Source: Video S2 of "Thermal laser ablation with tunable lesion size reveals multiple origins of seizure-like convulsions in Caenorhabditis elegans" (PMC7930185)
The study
The authors built an infrared laser that makes heat lesions of adjustable size in living worms. They used it to cut nerve cords in acr-2 gain-of-function mutants, which are already known to have sporadic seizure-like muscle contractions (convulsions).

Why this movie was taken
It shows a day 1 adult of strain YX200, acr-2(gf), whose ventral and dorsal nerve cords were both cut at mid-body. Worms recovered for 4 h, then were filmed on an unseeded plate. White signal is red fluorescence from wCherry in a subset of ventral cord motor neurons; it marks cells, not activity, and helps show body deformation. Anterior is to the upper left. A second worm is partly in view at the right edge; its treatment is not stated. Recorded at 10 frames per second, shown at 1.5 times speed; field about 1 x 1.5 mm; clock in seconds. Letters are the authors' scores; the scoring scheme was anterior (A), posterior (P) or whole body (W).

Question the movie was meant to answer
When both nerve cords are cut at mid-body, do convulsions occur, and in which parts of the body?

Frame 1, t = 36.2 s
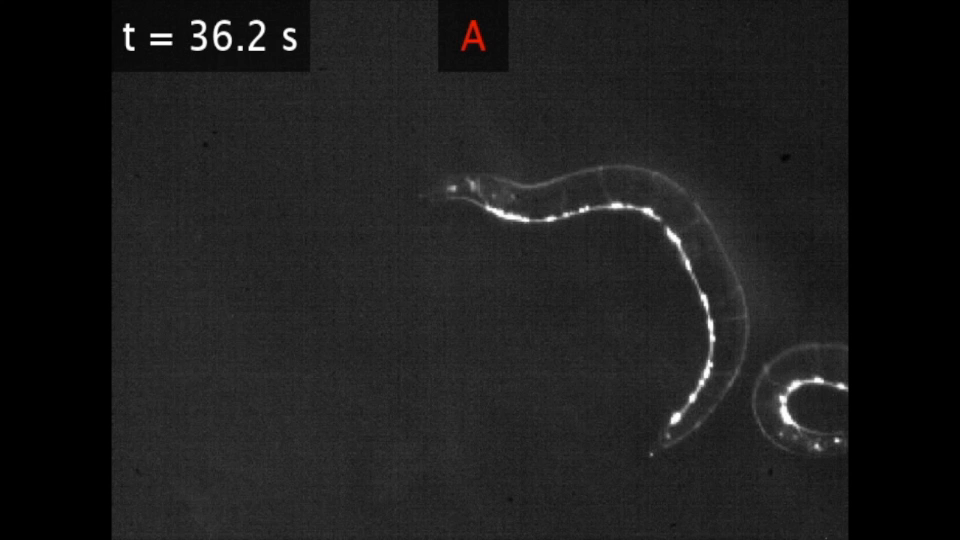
In *C. elegans*, ventral cord motor neurons drive the body-wall muscles, with cholinergic cells exciting one side while GABAergic cells relax the opposite side, so bends travel along the worm. The acr-2(gf) mutation makes an acetylcholine receptor on cholinergic motor neurons overactive and, in recordings from other work, also lowers GABA release [PMC2787625]. This tips the balance toward excitation, and dorsal and ventral muscles sporadically contract together, briefly shortening the body. Cutting both cords at mid-body tests whether convulsions need a continuous cord, or whether the motor circuit on either side of the cut can still generate them.

The wCherry-labelled cell bodies form a beaded ventral cord, while thin commissures cross the body toward the much fainter dorsal cord. Near mid-body the ventral label has a short break, and almost directly across the body the dorsal cord is interrupted too. Two breaks facing each other are very probably the two lesions, since a chance gap between labelled cells would affect only the ventral cord. Labelled neurons persist on both sides, so each half retains motor neurons, though wCherry does not report their activity.

The worm holds a broad ventral bend through mid-body and a shallow opposite bend behind the head. The authors score an anterior convulsion (A) now, but one posture cannot show shortening; later frames must reveal whether the anterior relaxes and lengthens.

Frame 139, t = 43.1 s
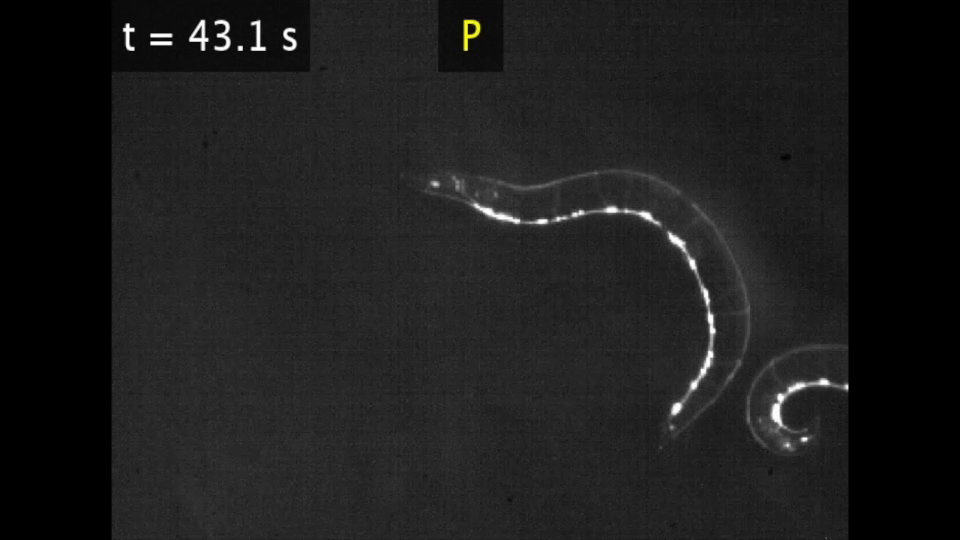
The two halves of the body now contract at different times, so each side of the cut can apparently produce its own convulsion. The anterior relaxes first: over about a second the head slides forward and re-extends, while the cord behind the neck lengthens only slightly, which supports the earlier A score as a real shortening.

The posterior then contracts twice while the head stays extended. From 38.7 s the labelled neurons behind the gap crowd by about 11% in half a second, under the first P; half of that is undone by 40.5 s and most by 42.5 s. From 42.9 s they crowd again, by about 5% within 0.2–0.3 s, giving the present P. In the first burst the dorsal cord between the cut and the posterior commissure shortens too, by about 8%, so dorsal and ventral muscles do shorten together rather than passing on a bending wave. The first 75 µm or so of ventral cord behind the gap hardly shortens; the contraction lies farther back, perhaps because muscle or motor neurons beside the lesion were damaged.

The likely source is acr-2(gf)-driven overexcitation of motor neurons behind the lesion, without timing from the anterior cord. Muscle-to-muscle coupling or spared fibres could still link the halves, but this pair of posterior events shows no matching head retraction.

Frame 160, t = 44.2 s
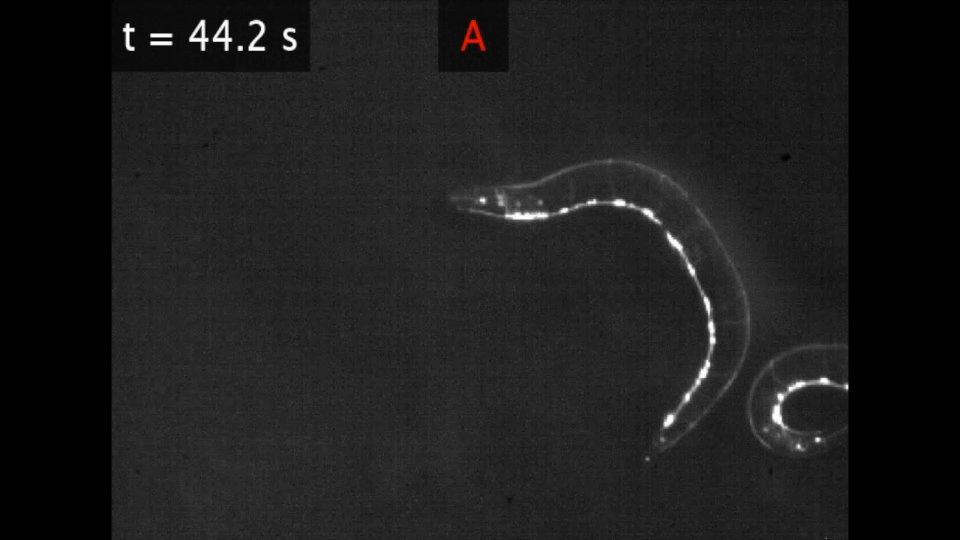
The anterior half now convulses as the posterior half relaxes, the reverse of the previous pattern. The posterior holds its contraction until about 43.6 s, then the tail starts to ease out. By 43.8 s the head is pulling back, covering nearly all its retraction within half a second. Labelled neurons ahead of mid-body crowd by about 16% along the ventral cord and the shallow neck bend flattens. The dorsal side shortens less: the head and neck draw in dorsally as well, but the dorsal cord between the lesion and the nearest anterior commissures changes by only about 2%. Dorsal and ventral muscles are therefore probably contracting together in the head and neck, with ventral muscles stronger along the rest of the anterior.

Cells beside the ventral gap barely move, and shortening gives way to lengthening close to it, which strengthens the case that the gap is the lesion. A reversal could also carry head and tail backward, but would not alone explain this crowding.

Opposite changes on the two sides suggest that motor neurons ahead of the cut fire their own burst. Behind it the neurons spread by roughly 7%, mostly during the same half second as the head retraction and much faster than after the previous posterior burst. Anterior contraction therefore probably raises internal pressure and helps extend a posterior that was just starting to relax.

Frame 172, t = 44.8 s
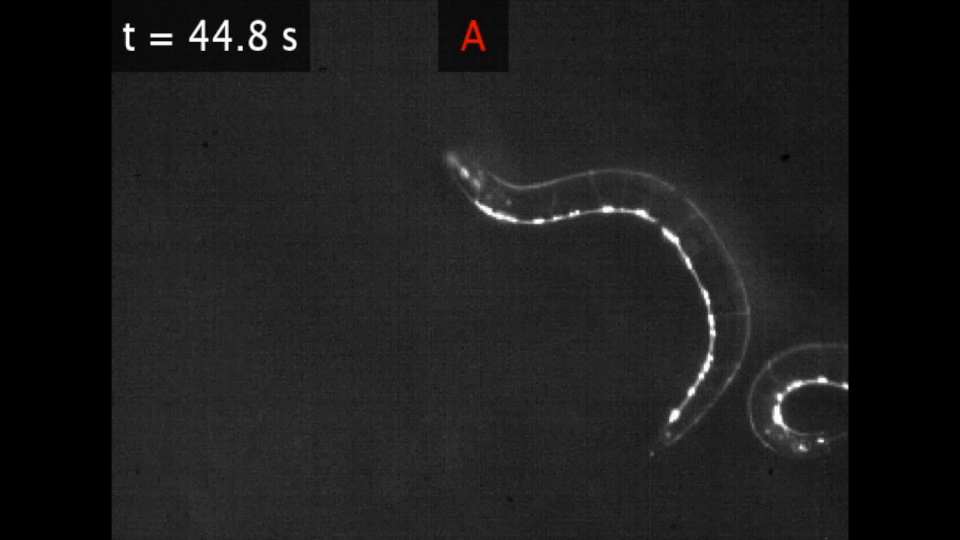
The anterior half now comes out of its convulsion and goes back to bending, although the A score stays on. Labelled neurons along the anterior ventral cord spread apart by about a sixth, mostly by 44.7 s, so the ventral muscles let go first. The dorsal side does not lengthen with them: it stays short while the head swings dorsally and the neck bend deepens. Dorsal muscles are therefore still pulling as ventral ones relax, probably because head and neck motor circuits ahead of the cut regain their alternating drive, and the head is only partly re-extended.

Behind the gap, neuron spacing hardly changes. The tail's small forward shift matches that of the cells beside the gap, so the posterior slides as a unit rather than convulsing again. It does not shorten as the anterior lengthens, so pressure exchange alone would not explain everything, although an already full-length posterior has little slack to give back. An anterior episode of about a second therefore passes its peak without a visible posterior contraction, consistent with separately acting circuits.

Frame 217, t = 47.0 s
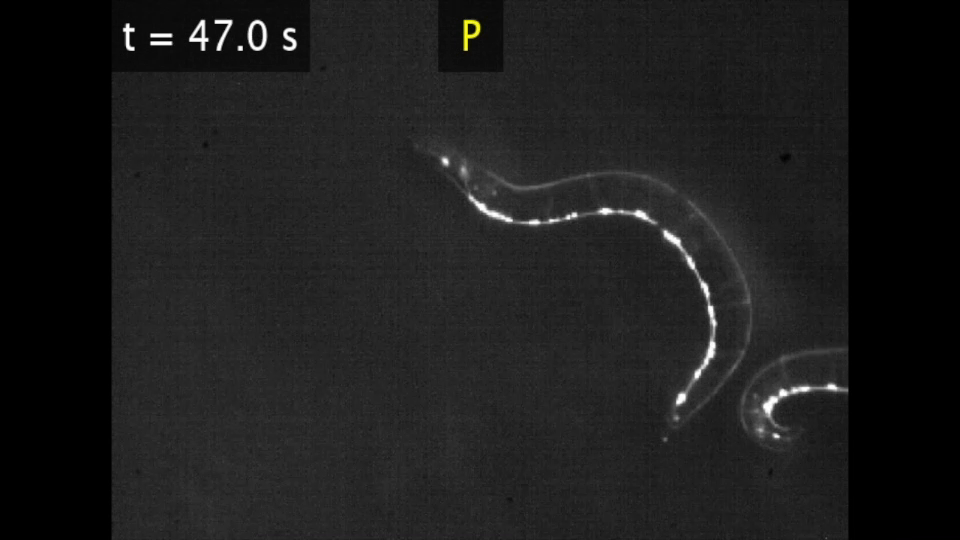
The posterior half convulses again after a brief quiet period, while the anterior half stays relaxed. The head keeps extending until about 45.9 s, completing the anterior's recovery.

Both halves then hold nearly still, until the tail begins to pull forward around 46.6 s and does most of its shortening within 0.3 s. Labelled neurons behind the gap crowd together by roughly 10%, while those beside it stay put. The dorsal cord between the cut and the posterior commissure shortens by about 7% and the bend persists, so dorsal and ventral muscles are shortening together.

Because the anterior is already still, its relaxation is unlikely to be driving this contraction mechanically. Motor neurons behind the lesion are the more likely source, probably through renewed acr-2(gf)-driven excitation. The neighbouring worm starts moving at about the same time; no contact is visible, but a shared disturbance of the plate cannot be excluded.

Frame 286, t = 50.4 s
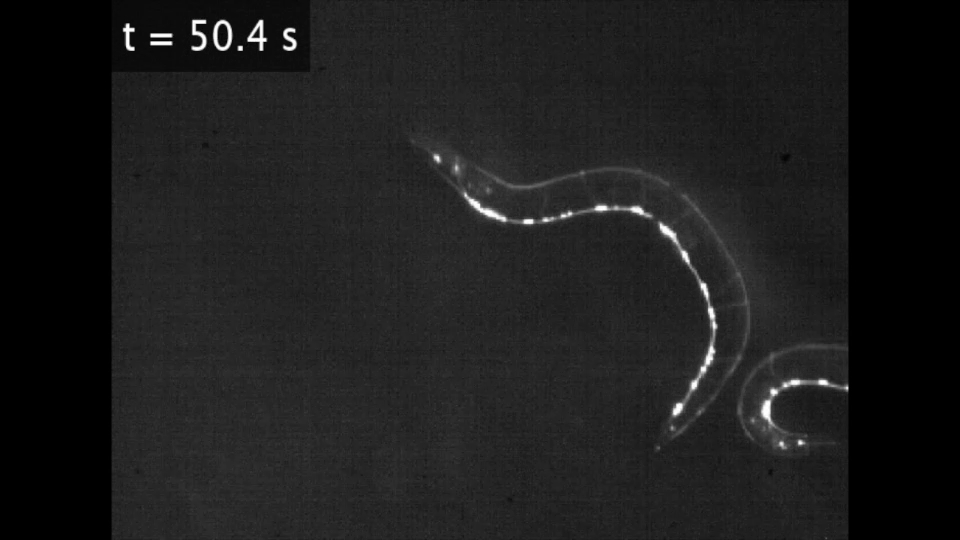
The posterior half now relaxes, ending its convulsion while the anterior shows no contraction of its own. The P score persists at 48.2 s but is gone by 48.7 s, as labelled neurons behind the gap spread apart by roughly a tenth and the tail extends backward. Most of this recovery takes about two seconds, slower than the rapid shortening before 47.0 s. The burst of excitation has probably ended, leaving calcium clearance and the elasticity of muscle and cuticle to restore length.

Ahead of the gap, the labelled neurons shift slightly forward with almost unchanged spacing, perhaps pushed by the lengthening posterior, and the head extends a little. The bends stay in place, so no propagating locomotor wave takes over. After about 49.3 s the worm is nearly still. A posterior contraction that starts and finishes without a visible anterior partner further supports independent convulsions on either side of the cut, although posture cannot show whether the anterior neurons were silent.

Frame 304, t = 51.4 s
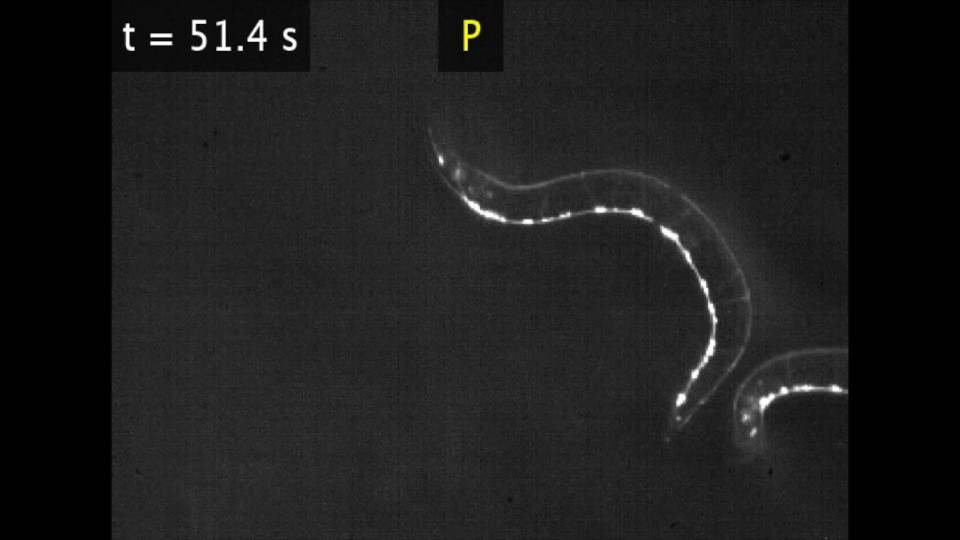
The posterior half convulses again, about four seconds after its last contraction began near 46.6 s, so motor circuits behind the lesion can apparently recover and burst repeatedly. The tail starts forward around 50.6 s, does nearly all its shortening by 50.9 s, then holds. Labelled neurons behind the gap crowd together by about 8%, mostly toward the tail. The dorsal end of the posterior commissure also moves toward mid-body, so dorsal and ventral muscles are probably contracting together.

Neuron spacing ahead of the gap barely changes, yet the nose bends dorsally from about 50.9 s without the head shortening. Head muscles can therefore still pull unequally on the two sides while the posterior convulses, probably under head motor circuits ahead of the cut.

The neighbouring worm's main head swing comes only after 51.0 s, once the tail has shortened. This makes its movement an unlikely trigger here, although a shared disturbance is not excluded.

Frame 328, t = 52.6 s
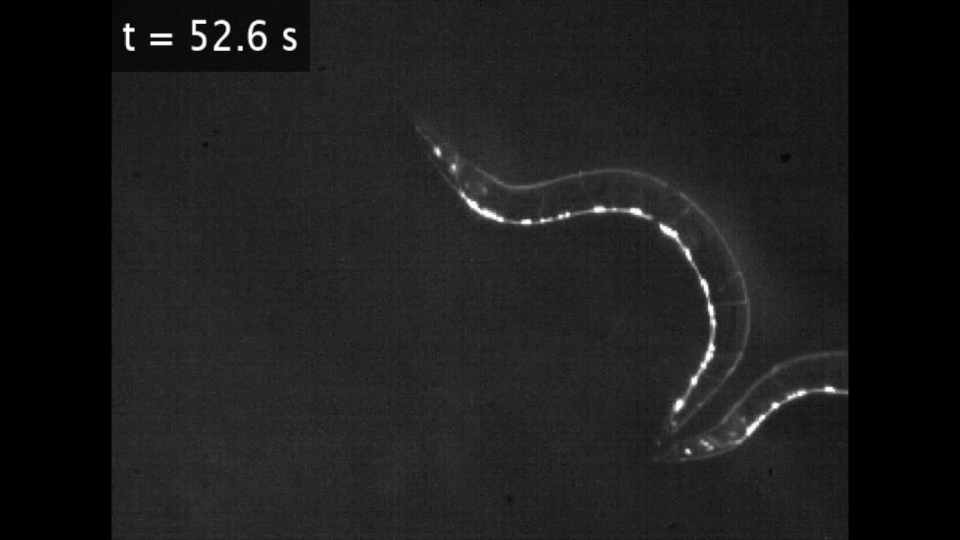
The posterior half is relaxing from its latest convulsion, again without a matching contraction ahead of the lesion. From about 51.3 s the tail eases backward, and by the current frame the labelled neurons behind the gap have spread by roughly 5%, undoing about two thirds of the crowding. This gradual return, slower than the shortening, fits fading motor neuron excitation followed by calcium clearance and elastic recoil. The P score outlasts the start of lengthening, but each complete P so far has been shown for two seconds, so its end does not time the relaxation.

Neurons from the neck to the gap stay almost still, but the head extends and its dorsal nose bend straightens. That is more likely local head-muscle control than a forward escape, since no body wave follows.

The neighbouring worm sweeps its head against the tail by about 52.0 s. Relaxation had already started, so contact did not trigger it, though it may shift the tail slightly. In other work acr-2(gf) worms shrink when touched [PMC2787625], and wild-type worms escape forward from tail touch. Neither response is visible yet, if the touch was sensed at all.

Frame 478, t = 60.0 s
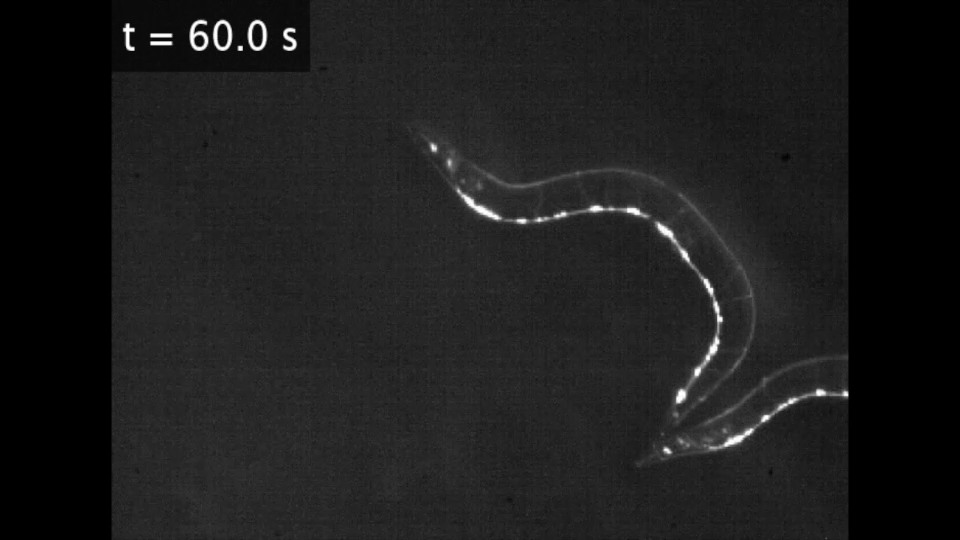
The posterior half convulses twice more, while the anterior shows no matching contraction. In the first, from 53.6 s, labelled neurons behind the gap crowd by about 6% in half a second, close to the previous burst; half is undone by 55.0 s and the rest by about 56.3 s. The second, from 57.0 s, is stronger, about 9% in 0.4 s, and relaxes over the next two to three seconds. Dorsal cord between the cut and the posterior commissure shortens in both, more in the second. The modest difference in strength probably reflects recruitment or burst length among motor neurons behind the lesion.

The bend also redistributes, flattening just behind the gap and sharpening toward the tail. Dorsal and ventral muscles there are probably again driven unequally, perhaps by a feeble posterior locomotor rhythm, although the convulsions could reshape the bend passively.

The neighbour's head lies along the tail throughout. It is still when the first burst begins, but between about 55.4 and 56.2 s it curls against the tail, roughly a second before the second. Since acr-2(gf) worms shrink when touched in other work [PMC2787625], touch may have triggered or strengthened that contraction; the first has no such prompt.

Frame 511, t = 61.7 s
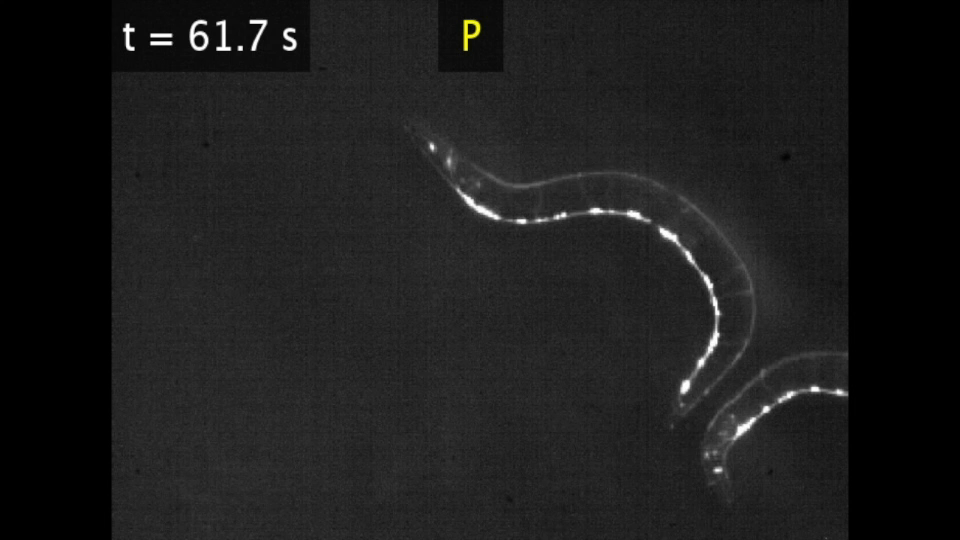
The posterior half convulses again after a pause, so the circuit behind the lesion is still producing repeated bursts, now roughly every three to five seconds. Until 61.4 s the tail is nearly still, and then almost all the shortening comes within about 0.3 s. Labelled neurons behind the gap crowd together by roughly 9%. The dorsal cord between the cut and the posterior commissure shortens by about 5%, so muscles on both sides are contracting together.

The contraction pulls from both ends: the tail moves forward while the cells on both sides of the gap slide slightly tailward together. The lesion region therefore holds as one piece and is towed by the posterior rather than opening. Neurons from the neck to the gap nearly keep their spacing and the head does not retract, so the burst appears confined behind the lesion.

The neighbour's head leaves the tail by about 60.6 s, nearly a second before onset. Ongoing contact is therefore an unlikely trigger, which makes touch less necessary to explain the earlier bursts, although a delayed response to its release remains possible.

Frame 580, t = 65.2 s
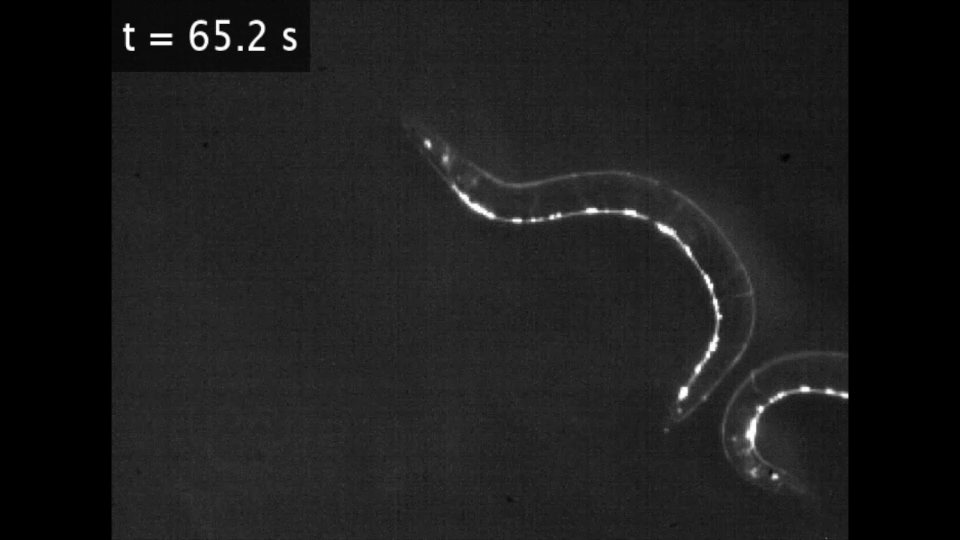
The posterior half ends its convulsion and relaxes, while the anterior half neither shortens nor bends anew. The contraction holds, perhaps tightening slightly, until about 62.3 s. Then the tail eases backward, fastest just before 63.4 s, by which time the P score has gone, and more slowly afterward. By 65.2 s the labelled neurons behind the gap have spread by roughly 5%, undoing more than half of the earlier crowding, which fits the slow calcium clearance and elastic recoil suggested for previous relaxations.

The head, the anterior cord and the first neurons behind the gap all drift forward a little, with anterior spacing almost unchanged. The lengthening posterior probably pushes the front forward passively: no wave travels along the body, so this is unlikely to be crawling, although weak muscle drive could contribute.

The neighbouring worm curls its head ventrally from about 64.0 s, after most of the relaxation, so it did not start it. No new burst follows in these frames.

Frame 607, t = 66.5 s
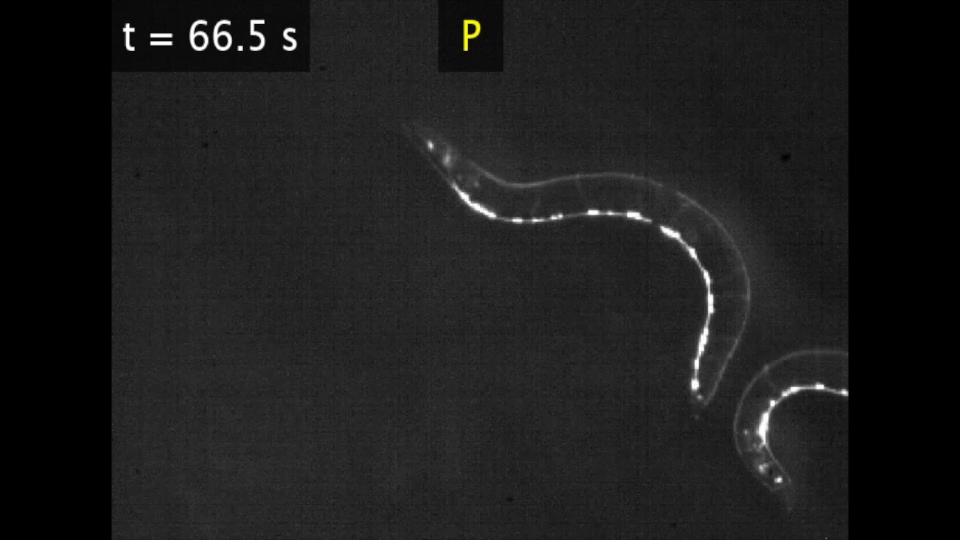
The posterior half convulses again, about four seconds after the last onset near 61.4 s, in line with its earlier rhythm of repeated bursts. The tail begins moving forward around 65.6 s and shortens until about 66.3 s, a slower build than the previous 0.3 s contraction, perhaps because motor neurons behind the lesion are recruited less synchronously. Labelled neurons there crowd together by roughly a tenth.

The tail also swings dorsally, flattening the ventral bend. Pure dorsal bending would stretch the ventral cord, yet its neurons crowd, so both sides are probably contracting, with the dorsal side stronger.

Ahead of the gap, neurons do not crowd. Those nearest it shift slightly tailward and the head moves back only a little, which fits passive traction from the contracting posterior rather than an anterior convulsion.

The neighbouring worm starts drawing away at nearly the same moment, without visible contact. Touch is an unlikely trigger, but a shared disturbance of the plate or surface film remains possible.

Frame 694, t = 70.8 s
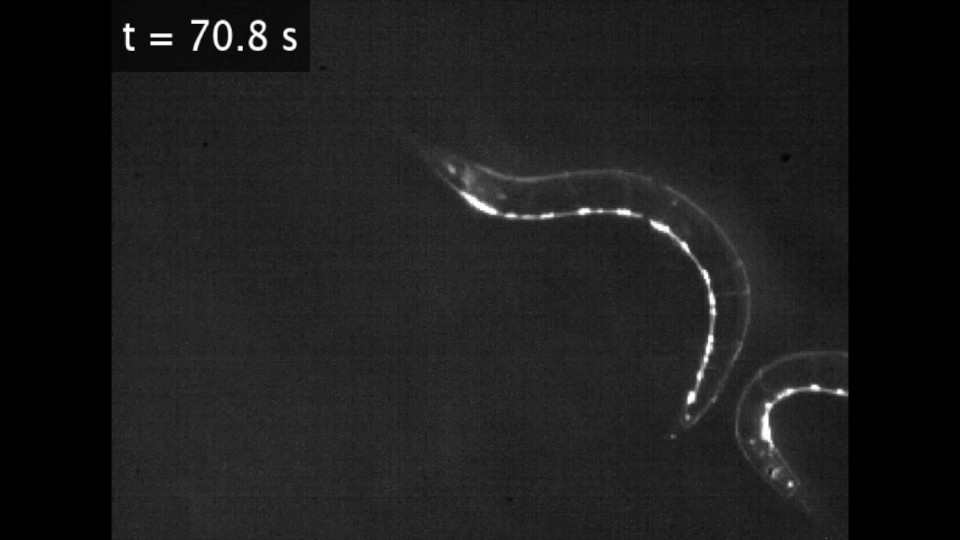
The posterior half relaxes, and then the anterior half shortens for the first time since the episode near 44 s. The tail holds until about 68.0 s, by which time the P score has ended. It then eases backward and swings ventrally, restoring the broad bend as the stronger dorsal pull fades. By 70.8 s, labelled neurons behind the gap have spread by roughly 15%, a large recovery after the strongest posterior burst so far.

From about 69.5 s the head pulls back while cells on both sides of the gap move forward. The shortening is in the head and neck: the head neurons close up on the front of the ventral cord and that region draws in by about 15% on both its dorsal and ventral sides and thickens slightly, whereas the ventral cord from behind the neck to the gap keeps its spacing until about 70.7 s. Opposite movement at the two ends argues against a simple reversal and suggests head and neck muscles contracting together on both sides. Head blurring could mean fast motion or tilt, which would exaggerate the shortening. No A is scored yet, so this may be a weak or just-starting convulsion.

The posterior keeps lengthening meanwhile, perhaps partly stretched by anterior traction, but its relaxation began first. This again fits motor circuits bursting separately on each side of the lesion.

